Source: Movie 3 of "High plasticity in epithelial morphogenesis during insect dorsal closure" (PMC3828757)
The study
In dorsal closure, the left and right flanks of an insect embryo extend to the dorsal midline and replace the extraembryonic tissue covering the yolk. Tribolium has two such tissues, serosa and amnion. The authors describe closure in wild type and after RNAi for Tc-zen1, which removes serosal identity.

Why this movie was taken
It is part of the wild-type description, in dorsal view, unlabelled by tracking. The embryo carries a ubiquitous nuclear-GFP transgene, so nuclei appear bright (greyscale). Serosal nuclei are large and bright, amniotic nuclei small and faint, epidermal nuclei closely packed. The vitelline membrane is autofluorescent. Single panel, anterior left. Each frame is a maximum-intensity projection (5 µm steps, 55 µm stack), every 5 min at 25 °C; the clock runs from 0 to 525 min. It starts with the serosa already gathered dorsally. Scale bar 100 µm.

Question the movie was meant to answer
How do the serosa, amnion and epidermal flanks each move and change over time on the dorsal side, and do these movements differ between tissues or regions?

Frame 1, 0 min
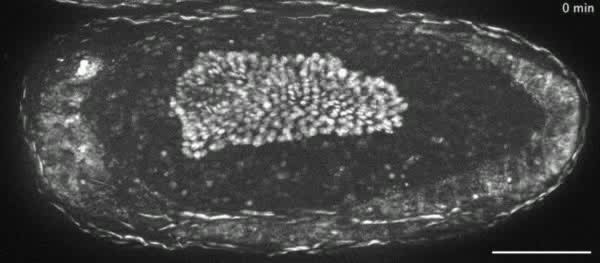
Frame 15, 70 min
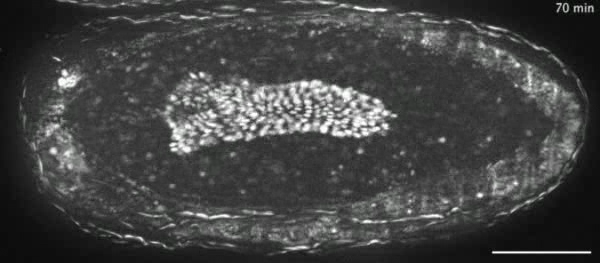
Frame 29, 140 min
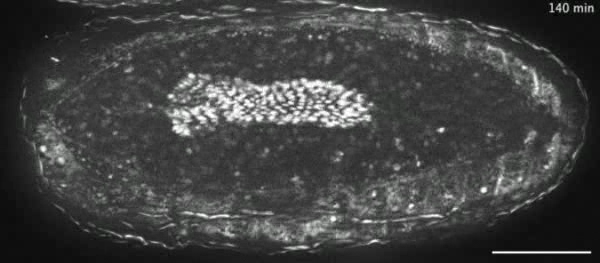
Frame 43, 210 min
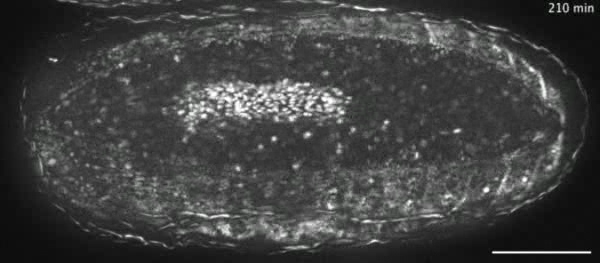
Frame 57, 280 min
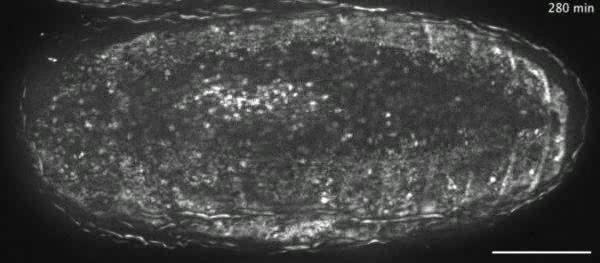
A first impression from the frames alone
The serosa compacts in two steps with different axes: it narrows first, then shortens. Seen: serosal mid-trunk width falls from about 90 to 53 µm by 70 min while length stays near 240 µm. Later, mainly after 105 min, length falls to about 180 µm while width changes little. A sheet contracting uniformly should shrink in both axes together. Inference: the contractile axis may switch, the two ends may be anchored early and released later, or the narrowed sheet may resist further squeezing. Some late shortening could instead be the posterior tip sinking.

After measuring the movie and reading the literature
Beetle serosa narrows first, shortens later
In two filmed beetle embryos the outer membrane gathered on the back first narrowed from side to side with little or no loss of length and only later shortened; whether narrowing then stops differed between the two embryos.

Not tested: cell areas in three dimensions, tension and myosin. These movies are projections, so what follows concerns the visible outline, in two wild-type embryos.

After withdrawal, the beetle serosa lies on the back and folds into the dorsal organ. The first reader proposed compaction in two steps along different axes.

The first step is real. In Movie 3, from 0 to 60 min, length changes 0 to -3% while mid-width falls 36-39% in four segmentations. The two rates differ by 48-49%/h at three thresholds with curvature correction, and optical flow inside the sheet agrees.

The second step was misdescribed for this movie. Length begins falling soon after 60 min, but width keeps falling: from 105 to 210 min, length loses 22-23% and width 22-28%. Mean width and length shrink at equal rates. Against exact equality, the central part narrows slightly more slowly than the sheet shortens, -9 to -12 versus -14%/h. So compaction goes from strictly lateral to nearly uniform, not to lengthwise only.

Movie 1, an oblique view of a second embryo, repeats the order: length -3 to -4 versus width -28 to -35%/h at 180-276 min, then length -10 to -17 with flat width at 340-460 min. The order holds in 2 of 2 embryos. The width stall holds in 1 of 2, under tilt and with degeneration.

The mechanism is inferred. Detected nuclei fall from 283 to 207 in the first hour while projected density barely changes, more loss than an approximate compression control gives. Nuclei are probably being stacked or hidden. The paper's sections show a pseudostratified, folded serosa that later sinks. Lengthwise compaction may also have preceded this window: both ends pull in earlier in Movie 1, and the fixed saddle-stage serosa is broad and short. An axis switch, end anchoring and resistance of the narrow sheet all remain possible, each less likely. Fading of the posterior end may add to late shortening but does not explain its start.

The source paper plots rim tracks from this embryo and shows a broad sheet becoming a strip. Its closing schematic draws inward contraction from all sides, and its serosal distance plots stop earlier. Nothing viewed states the order. Related papers opened describe folding and late internalisation without this time course. What is left as new is a timed order in two embryos, a modest addition to a known folding process.

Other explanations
1. Contractile-axis switch. For: strong early anisotropy; Movie 1 late is lengthwise only; mild late bias in Movie 3. Against: Movie 3 width keeps falling 9-15%/h, so the lateral component does not switch off. Myosin untested. About 15%.
2. Ends anchored early, released later. For: posterior edge nearly still to 60 min, then travels about 55 px, anterior edge little. Untested by cuts. About 15%.
3. Narrow sheet resists further squeezing. For: Movie 1 width flat after 340 min. Against: Movie 3 loses a further 22-25% after 105 min. About 7%.
4. Posterior tip sinking or degenerating from view. For: posterior contrast falls from 38 to 29 by 180 min and brightness at 210 min. Against: brightness 107-114 at 60-120 min while length already falls; tracked posterior rim nuclei translate anteriorly (by eye). Main cause about 8%; contributor after 150 min likely.
5. Measurement artefact. Threshold and curvature do not remove the order; early constant length argues against scale change. Movie 1's late flat width may still be partly view or degeneration.

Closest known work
Nearest: PMC3828757 (opened, source): same embryo, rim tracks and fixed stages already imply lateral narrowing and anteriorward posterior-end travel. Left as new: only the time order and rates, 2 embryos.
PMC4786423 (passages opened): Tribolium serosa drives compaction, anterior and posterior arms fold medially, hollow dorsal organ; no length-width time course in passages read.
PMC5851697 (passages opened): Megaselia serosal area versus time, with actomyosin-dependent internalisation late; another species, area only.
PMC12538966 (passages opened): contraction waves in Tribolium membranes, not dorsal-organ shape.
PMC11274815 (passages opened): AP/DV extents, at blastoderm.
PMC10775355 (abstract only): Drosophila amnioserosa cell aspect ratio rises during closure.

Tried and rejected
Automatic extraction of the authors' blue circles: tracks stuck, discarded; tracks read by eye. Late optical flow: direction alternates between windows and underestimates outline change, not used. Delaunay AP/DV ratio 1.08 to 1.19 by 60 min, then about 1.2: agrees with early anisotropy, and no late reversal, but nuclei overlap. Anterior width setting-dependent. My first statement that late rates are indistinguishable was withdrawn after a check: it holds for mean width, but central width falls slightly more slowly than length.

